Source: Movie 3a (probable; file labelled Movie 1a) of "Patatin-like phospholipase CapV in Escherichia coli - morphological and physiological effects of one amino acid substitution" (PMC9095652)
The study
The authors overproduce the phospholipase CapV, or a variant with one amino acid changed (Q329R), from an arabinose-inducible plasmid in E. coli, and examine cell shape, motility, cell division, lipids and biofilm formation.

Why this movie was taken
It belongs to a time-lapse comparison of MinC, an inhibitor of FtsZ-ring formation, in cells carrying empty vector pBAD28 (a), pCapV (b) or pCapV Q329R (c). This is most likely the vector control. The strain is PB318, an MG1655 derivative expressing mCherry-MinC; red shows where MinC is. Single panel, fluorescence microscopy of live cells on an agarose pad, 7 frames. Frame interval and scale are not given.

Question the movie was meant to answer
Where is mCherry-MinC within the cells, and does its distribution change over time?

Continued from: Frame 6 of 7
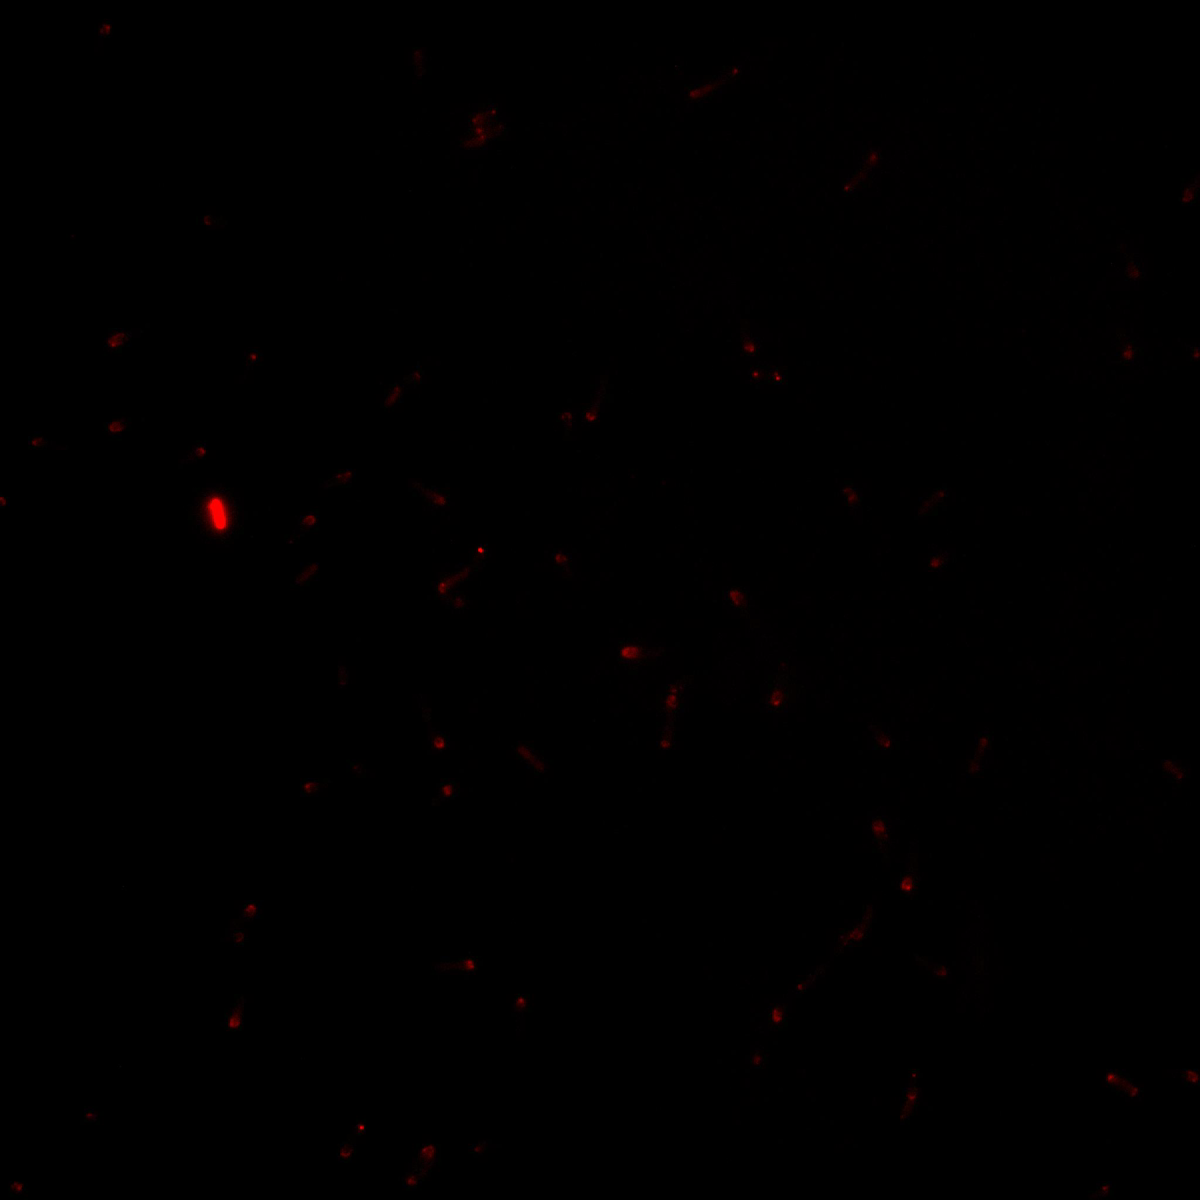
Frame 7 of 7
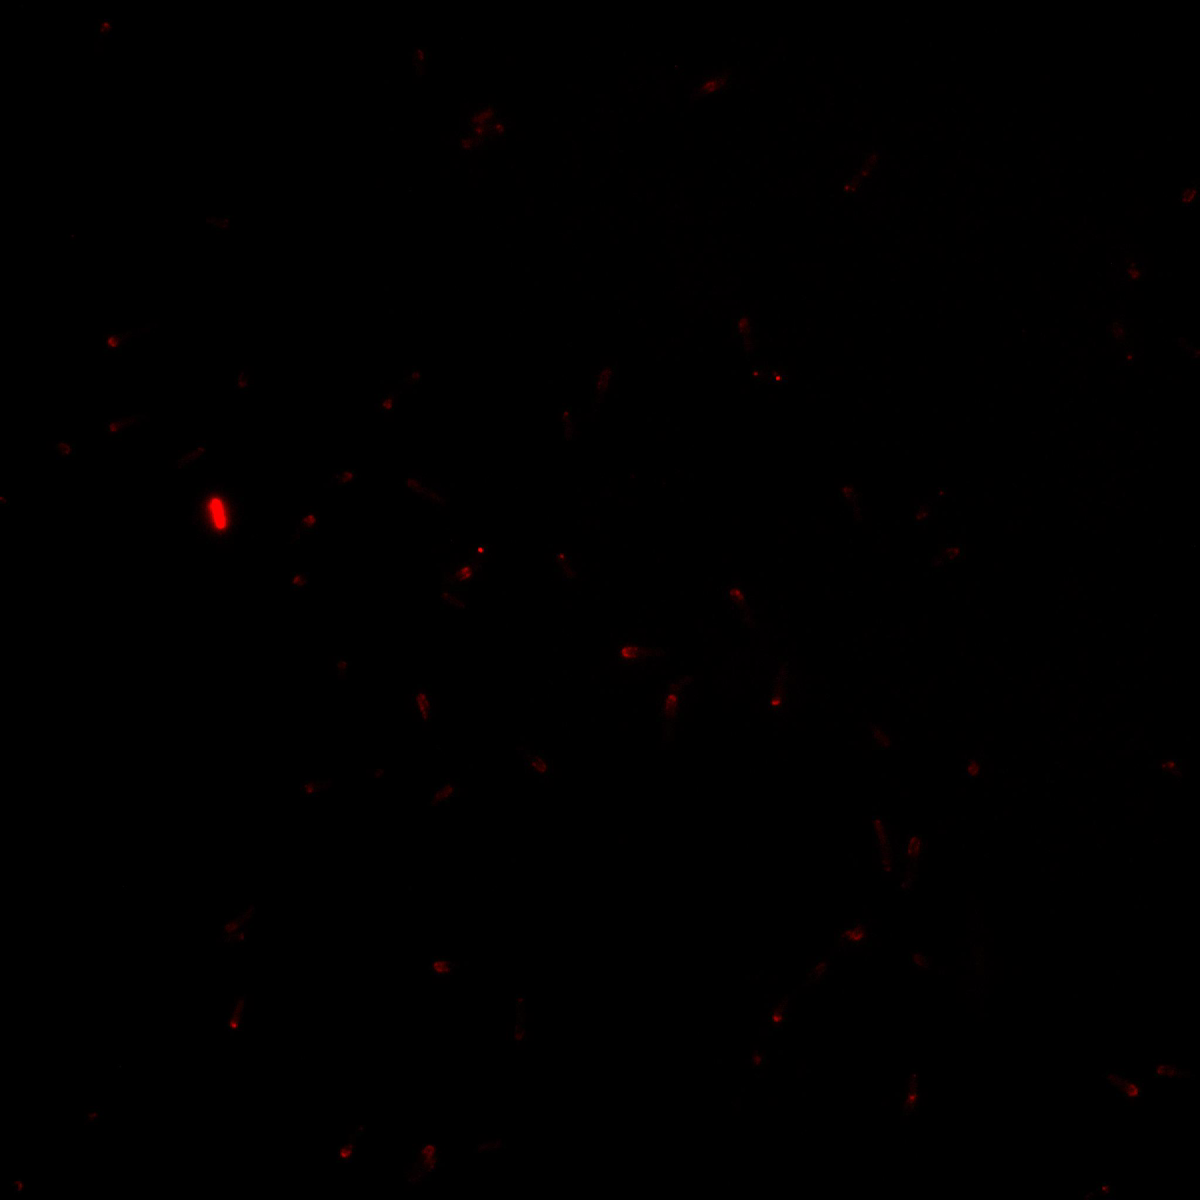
MinC is still cycling in the last frame, and cells again move to the stage their previous state predicted. Several cells have swapped a polar cap for a U-shaped one at the opposite end, one with only a faint trace at its old pole. A nearly even cell has gathered MinC into a cap, while another cap has given way to weak signal along the body. The bright central cell keeps its new pole, and a neighbour's cap has contracted to a spot, as expected if MinE is eroding the MinD zone poleward.

One elongated body has moved MinC from both outer ends to its middle, again fitting sister cells meeting at a septum or a mid-length zone in one long cell.

The intensely filled cell shows no redistribution, and a few small bright foci stay in place, perhaps because MinC is aggregated there. Overall, MinC's distribution is dynamic and mostly polar, consistent with a working Min oscillator. Over the movie a typical cell returns to its starting pole after about five frames, with most cells between four and six. The period in seconds needs the frame interval, and any CapV effect needs the matching movies.

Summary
E. coli places its division site partly through the Min system. MinD-ATP binds the polar membrane and recruits MinC, which inhibits FtsZ-ring assembly. MinE triggers ATP hydrolysis and releases both, and MinD then rebinds at the other pole. MinD and MinE are not visible here; mCherry-MinC reports the cycle.

The frame interval is unknown, so timing is by frame. In frame 1 most cells hold MinC at one pole, often as a U-shaped cap. By frames 2-3 many caps have switched ends, and in frames 4-7 cells keep passing through cap, shrunken spot, even or two-ended signal, and opposite cap. The bright central cell switches pole by frame 3, shrinks its cap to a spot by frame 5, and is back at its original pole in frames 6-7. Of 41 measurable cells, 40 switch at least once and 36 at least twice; a full cycle takes about five frames (mostly four to six). Neighbours are often out of phase. One intensely filled cell shows no redistribution, though its signal exceeds the recorded range. A typical cell loses about 60% of its signal by frame 7, probably through bleaching, yet the cycling continues.

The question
MinC is mostly at the cell poles, and its distribution changes in nearly all cells. Caps and pole switches are clear when frames 1, 3, 4 and 6 are compared: most cells are at the opposite pole in frame 4, and 27 of 34 are back at their first pole in frame 6. Intermediate states in frames 3-5 support pole-to-pole transfer. This agrees with the oscillation known from wild-type cells.

The movie answers the question clearly for location and for change, but only partly for dynamics. The cycle is measurable in frames, not seconds. If it takes the 40-120 s reported elsewhere (PMC10369030), frames would be roughly 8-24 s apart; that is a guess from other work. Skipped whole cycles are not formally excluded, but cells passing through the same ordered stages at similar rates make them unlikely. This movie alone cannot show a CapV effect, and its identity as the vector control is only probable: a second seven-frame movie from the paper shows similar short cells with about the same cycle in frames, while another shows filaments with several MinC zones that shift along the cell.

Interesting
1. *Neighbours keep separate phases.* The side-by-side pair holds MinC at opposite ends in frames 1-3, at the same end in frame 4, and at opposite ends in frames 5-6. This does not need different periods: one cell switches slightly before the other around frame 4 and again by frame 7, so a steady offset would give brief same-end moments. Moderately sure, because sampling is coarse. Test: image every few seconds with cell outlines and follow the offset over many cycles.

2. *Middle and outer ends alternate.* One elongated body has MinC at both ends in frame 1, the middle in frames 2-3, the ends in frames 5-6 and the middle in frame 7; at least two other bodies alternate similarly. Mirrored sister oscillators or a two-wavelength pattern in one long cell could explain it. In other work, MinD shows such symmetric patterns around septum closure (discussed in PMC4446092). The two halves are at different stages in frame 4, which favours partly separate oscillators. Sure of the pattern, unsure of the cause. Test: add a membrane dye and label FtsZ.

3. *Some foci become fixed.* A cell in the central chain has an extended zone in frame 1 but a compact bright focus at the same end from frame 2 through frame 7. The focus stays bright while other cells bleach, and the next cell in the chain keeps cycling. MinC may have aggregated, or this cell's cycle may have stalled under illumination. Sure that the focus persists, low confidence in the cause. Test: use FRAP, lower light doses and another MinC tag.

